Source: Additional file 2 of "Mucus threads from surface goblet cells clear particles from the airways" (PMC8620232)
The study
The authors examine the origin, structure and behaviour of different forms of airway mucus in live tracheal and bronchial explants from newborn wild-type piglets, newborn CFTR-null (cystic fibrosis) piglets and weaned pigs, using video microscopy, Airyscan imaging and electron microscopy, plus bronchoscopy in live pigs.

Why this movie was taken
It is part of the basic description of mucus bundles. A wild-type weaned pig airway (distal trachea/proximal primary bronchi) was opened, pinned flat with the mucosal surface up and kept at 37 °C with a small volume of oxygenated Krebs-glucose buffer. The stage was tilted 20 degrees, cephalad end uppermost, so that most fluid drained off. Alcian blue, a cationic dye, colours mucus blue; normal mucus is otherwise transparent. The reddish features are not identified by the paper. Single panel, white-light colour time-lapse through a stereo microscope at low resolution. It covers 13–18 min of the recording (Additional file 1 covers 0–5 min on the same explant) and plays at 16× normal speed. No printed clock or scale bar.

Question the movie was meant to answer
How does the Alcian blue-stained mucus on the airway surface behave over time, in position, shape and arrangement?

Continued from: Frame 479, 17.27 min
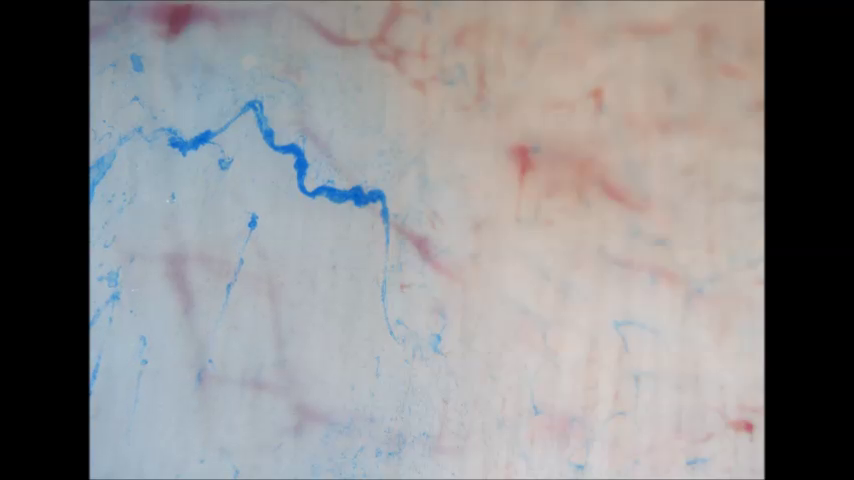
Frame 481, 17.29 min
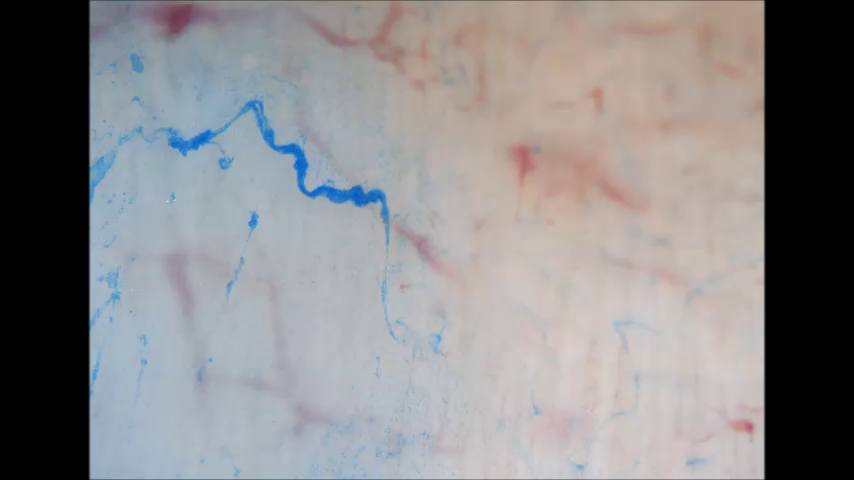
The mucus network holds its arrangement over about one second, with no joining and no clear breakage. The arch's end clump stays on its short, bowed limb. The filament edges slightly farther headward than the packed clump ahead of it, so it is probably still closing on the clump, but this small shift does not show what drives it.

The wispy tail behind the filament can no longer be followed toward the slower pieces. The same tail faded at 16.75 min and was traceable again later, so compression could explain this. A weak link could instead be starting to part: the filament does not leap forward and the pieces behind do not drop back, so no strongly loaded tether has clearly let go in this second.

The frayed mucus stays with the main cord, which does not move. This fits lasting adhesion and restraint, but one second tests neither.

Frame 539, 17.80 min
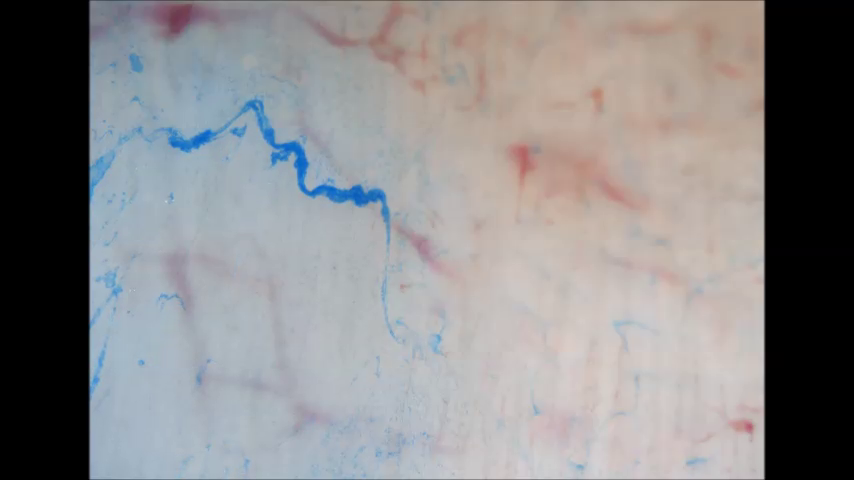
A rear link breaks, and the cord then gathers both loose pieces. At about 17.31 min, the small fleck behind the filament, until then carried steadily headward at about the packed clump's pace, snaps back a little and stops, while the filament springs forward with its wispy tail now free. Ends moving apart like this show that the tail had joined them under tension. Over the next several seconds the filament packs into the clump, which itself barely advances; recoil of their thread probably helped.

The compacted mass then speeds up about fivefold toward the cord with no visible link ahead, and slows on contact. Losing the rear drag would allow this, and a push from cilia below explains the continued drive best, although an unstained strand could be pulling.

The arch's end clump advances more slowly, though faster than before, and flattens beside the cord; fusion is unproven. Farther back, another strand's tail swings forward and folds into an arch as it leaves the isolated fleck behind. The cord takes in this mucus without visibly shifting, so it remains restrained while growing.

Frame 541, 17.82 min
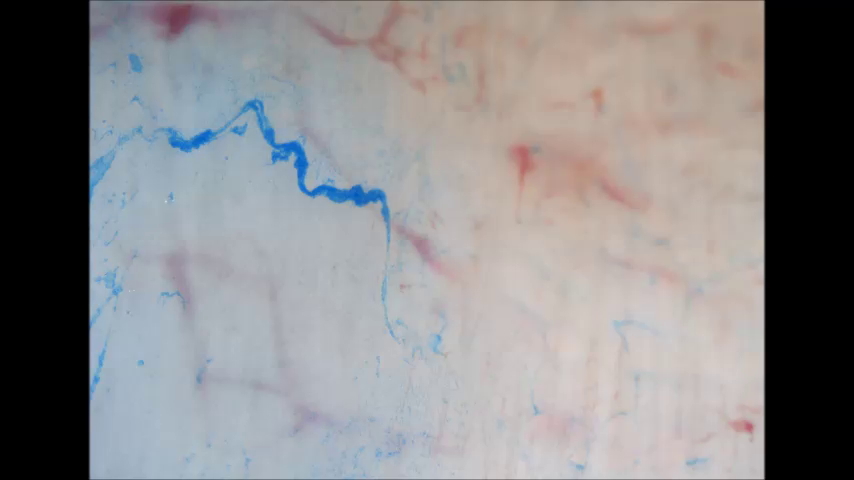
The mucus network holds its arrangement over about one second, with no clear joining, breakage or recoil. The compacted mass that the cord has just received stays frayed and in place against it, neither sliding nor springing back. Adhesion or entanglement therefore probably holds it for now, although fusion remains unproven. The cord keeps its bends and hanging limb, so taking on this load has not set it moving.

Farther back, the newly folded strand has probably edged headward, with a slightly flatter crest and a raised trailing end. That direction fits continued ciliary transport, but the shift is too small to measure its pace. The faint thread between the arch's end clump and the small fleck behind it is lost, probably through compression, since the fleck does not move and the clump does not jump. The isolated fleck shows no headward movement, still consistent with poor ciliary coupling.

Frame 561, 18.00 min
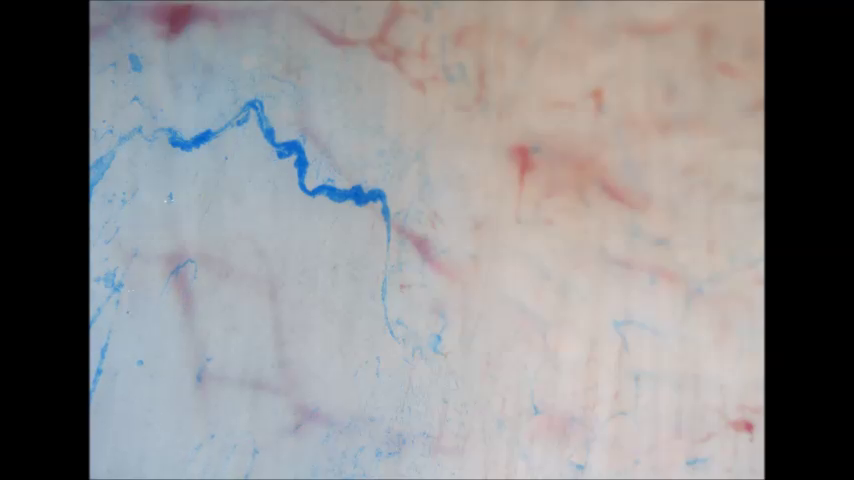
The cilia probably still drive loose mucus headward, while the stationary cord keeps consolidating what it collects. The frayed mass packed against the cord draws in its loose edge and becomes compact over several seconds. The arch's end clump closes most of its remaining gap and lies along the cord's limb. Ciliary pushing against a held cord would do this, though elastic shortening of short links could help; adhesion now looks firmer, but fusion is still unproven.

Farther back, the folded strand advances fairly evenly, confirming the small drift seen at 17.82 min. Its crest moves well ahead of one trailing end, so that limb lengthens and the flat arch becomes a tilted hook. This fits a pushed crest working against drag at that end. Thin strands behind also advance, while the isolated fleck still makes no headward progress.

By the end of the recording, separate strands have been transported unevenly, stretched, folded and gathered into a restrained, kinked bundle whose overall position has changed little.

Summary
Ciliated cells normally sweep mucus toward the larynx. Here, mucin strands moved as linked pieces at very different speeds while one kinked cord stayed almost in place. By 13.52 min, a thick hanging strand had folded into the cord; by 14.05 min, the beaded thread had reached it, then merged by 14.59 min. From 15.12 min, a packed clump pulled ahead of its filament and alternately stretched and relaxed the thread between them. The arch's crest draped over a stationary fleck, slipped off it before 16 min and sped up; near 16.17 min its outer limb gave way, and by 16.73 min that limb had packed against the cord. At about 17.31 min, the link behind the filament broke. The packed clump joined the cord by 17.80 min, and the end clump lay against it by 18.00 min. The cord thickened, but its apex and long hanging limb barely moved; its lower bend yielded somewhat, about half of that by 14.07 min. Ciliary pushing with elastic links and local tethering explains this best. The arch's end clump supports it: until about 17.3 min its pace hardly changed, whatever its crest did. Cilia, attachments and the headward direction were inferred.

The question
The movie answers this clearly for visible behaviour in one explant. The stained mucus forms a persistent, kinked bundle that keeps its overall position while loose strands travel to it, stretch, fold, snag, compact and join. The frames at 13.00, 14.59, 16.75 and 18.00 min show the cord holding its main bends as it thickens; 15.68 and 16.75 min show linked pieces approaching. It answers only partly why. Cilia and attachment sites are not visible, and the uphill direction is inferred, so ciliary drive, elastic shortening and unseen links cannot be fully separated. In other work on piglet tracheas, bundles move unevenly, are held at more than one place, and may be anchored by MUC5AC from goblet cells (PMC5596833). Contact and packing are clear; true fusion is unproven.

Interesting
1. Mucus stores tension and releases it. At about 17.31 min, a thread lets go: the filament springs headward and the fleck it had apparently been towing snaps slightly back, then stalls. The limb's jump near 16.17 min looks similar. The break is fairly sure. In cystic fibrosis pigs, strands elastic enough to pull particles backward impair clearance (PMC9060506), so whether links break or recoil may matter. Faster imaging with beads, after ciliary arrest or mucus-softening treatment, would separate recoil from ciliary transport.

2. The cord is probably held at lasting sites. In the 0–5 min recording of the same explant, its hanging limb and shoulder, a bend near its present apex, and several stained strands beyond the limb already lie in nearly the same places. Then, the apex and shoulder belonged to separate bundles, which probably joined between the recordings. The persistence is clear; gland openings, goblet-cell attachment or poorly beating cilia could explain it. High-speed ciliary imaging and sections through these sites would test this.

3. The isolated fleck is not truly stationary: it drifts slowly sideways and slightly away from the cord's headward side, and nearby bright specks and a pale clump drift sideways the same way, while the vessels beneath stay fixed. A surface film may be moving differently from mucus coupled to cilia, perhaps by drainage. The fleck's drift is clear, the explanation tentative. Tracking beads at different depths while changing the tilt would test it.

